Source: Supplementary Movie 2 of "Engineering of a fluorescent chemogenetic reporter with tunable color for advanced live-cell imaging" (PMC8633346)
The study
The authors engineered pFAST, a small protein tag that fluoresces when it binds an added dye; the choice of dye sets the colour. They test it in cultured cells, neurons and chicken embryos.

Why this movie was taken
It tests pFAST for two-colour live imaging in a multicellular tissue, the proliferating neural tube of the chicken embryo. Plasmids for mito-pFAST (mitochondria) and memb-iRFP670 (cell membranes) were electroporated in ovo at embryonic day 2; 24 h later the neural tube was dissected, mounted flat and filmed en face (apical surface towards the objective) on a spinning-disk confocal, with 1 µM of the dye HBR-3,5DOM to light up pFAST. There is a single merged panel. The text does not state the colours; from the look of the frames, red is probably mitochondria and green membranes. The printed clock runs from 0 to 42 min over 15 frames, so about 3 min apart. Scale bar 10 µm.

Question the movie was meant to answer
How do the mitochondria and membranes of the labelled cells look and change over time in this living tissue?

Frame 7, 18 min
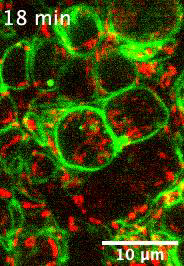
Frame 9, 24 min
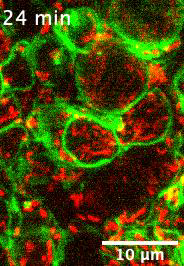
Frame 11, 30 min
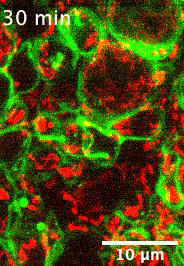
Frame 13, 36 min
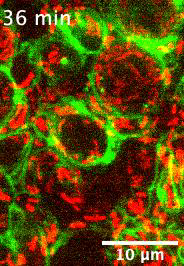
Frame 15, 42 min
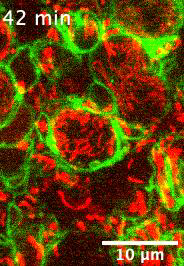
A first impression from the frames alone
Adjacent dividing cells use different mitochondrial layouts and timing. Frames: the first cell clears a sharp central zone at 9-12 min, and mitochondria return as it elongates at 15 min. The second stays about 10 µm wide from 27 to 39 min, has a weak gap and a finer, curved or swirling mitochondrial texture, and refills from 33-36 min, well before it is seen pinched at 42 min. Reaching full size to division takes roughly 9 min in the first cell and 18 min in the second. Knowledge: in cultured human cells, cortical actin waves can stir mitochondria during metaphase. Inference: the second cell may have a longer metaphase with more actin-driven stirring, a tilted spindle, or delay from crowding or light. A different section depth is the main alternative.

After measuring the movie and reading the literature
Two neighbouring dividing cells look different inside
In one optical slice, two neighbouring chick neural-tube cells (one of each kind) show differently placed mitochondria and roughly 3-9 minutes' difference in the time from full size to division, which is most simply put down to where the slice cuts each cell, normal spindle movement and normal variation, though the depth and chromosome information that would prove this is missing.

The tests that would settle this, a depth series and a DNA or spindle marker in the same cells, cannot be run on this single merged plane. What follows compares one cell with one cell.

What is seen. The first cell has a sharp mitochondria-free centre in two frames, 9 and 12 min (centre/periphery 0.13 and 0.08). The second reads 0.34-0.61 from 24 to 39 min; the ranges overlap at 9 min but not at 12 min. Dye entry raises the red signal about four-fold, but dimming and clipping the second cell to match leaves 0.28-0.56. From full in-plane size to division takes about 9-12 min in the first and 15-18 min in the second.

What is not. The second cell also has a deep gap at 21 min (0.10), perhaps a nucleus. The refill at 33-36 min is small and partly reverses. The swirling texture reaches the same alignment in the first cell and sits at the edge of the random range. None of five consecutive pairs of the second cell shows consistent rotation; three match poorly, two peak near zero. Stirring faster than the 3-min frames remains untested.

Explanation, inferred. Ordinary mitosis sampled in one plane, about 70% as a package. The second cell's membrane edge is broader, 0.46-0.62 against 0.36-0.43 µm, as an oblique or deeper cut would give, though weaker labelling could too. Its clear area is smaller and irregular, not absent. In Movie 4, one cell's metaphase plate lasts about 14 min in view and rocks by up to about 50 degrees; in Movie 3, one plate turns 45 degrees in 2 min. So 18 min at full size is not by itself a delay.

Measurements against this reading: the second cell is no smaller in the plane than the first, so a cut far from its middle is unlikely; both its lobes lie in the plane at division, so strong tilt then is unlikely; rocking was never measured in this cell. Modest obliqueness, rocking and plain variation remain.

Print. The source paper uses the movie for symmetrical mitochondrial segregation; Fig. 5h shows both cells, omits 30-39 min and does not compare them. The nearest paper opened, PMC12706016, images mitochondria en face through mitosis in chick in 3D. All that is left as new is a two-cell contrast whose cause is untested. Low interest.

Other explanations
1. Actin-wave stirring during a longer metaphase, about 6%. For: known in cultured cells (PMC11076292). Against: no cell-specific alignment and no rotation in 5 of 5 pairs. Untested: no actin marker; 3-min frames are too slow to exclude it.
2. Dye loading and display scaling as the main cause, about 9%. For: four-fold rise in red, which makes fine dim threads visible late. Against: the difference survives matched dimming and clipping.
3. Real delay of cell 2 from crowding or light, about 8%. For: it is the later of the two. Against: one marked cell in Movie 4 also holds its plate about 14 min, though that tissue was also under light. Untested: no low-light control.
4. Real difference in mitochondrial amount or network between the two cells, about 7%. For: thread brightness and fineness differ. Against: electroporation is mosaic, so reporter level and amount cannot be separated.

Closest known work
Nearest: PMC12706016 (opened, passages). Chick neural tube, en-face imaging of mitochondria and cell contours through mitosis at 3-min intervals, 3D volumes and a mitochondrial dispersion measure. It asks about inheritance between sisters and their fate. What is left as new here is only an n = 1 against 1 contrast in gap depth and timing between two mothers; I found no such comparison in the passages read, but did not read the whole paper or its supplement.
PMC8595210 (opened, passages): review; mitochondria sit around the spindle and actin waves reshuffle them. Explains the gap.
PMC11076292 (opened, passages): metaphase actin wave moves mitochondria in cultured cells, actin marked.
PMC10570144 (opened, passages): chick neuroepithelium, apical constriction in the 30 min before anaphase; no mitochondria.
PMC3814721 (opened, passages): zebrafish retinal progenitors, prometaphase delay in mutants; loosely related.

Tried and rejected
Global drift as a cause: in-plane shifts at most 1.4 px between frames; focus drift not testable. Brightness or clipping as sole cause: rejected. Swirl and rotation: no cell-specific signal. Clear-zone angle as spindle angle: aspect ratio 1.1-1.4 in cell 2 at 21-39 min, too round. Strong tilt at division: not supported, both lobes of cell 2 in plane. Third rounded cell, 33-42 min: centre goes from 0.22 at 36 min to 1.04 at 42 min while growing from 6.2 to 7.7 µm; its stage is unknown and its 33-min outline unreliable, so it shows only that a filled centre can occur in a cell not seen to divide.

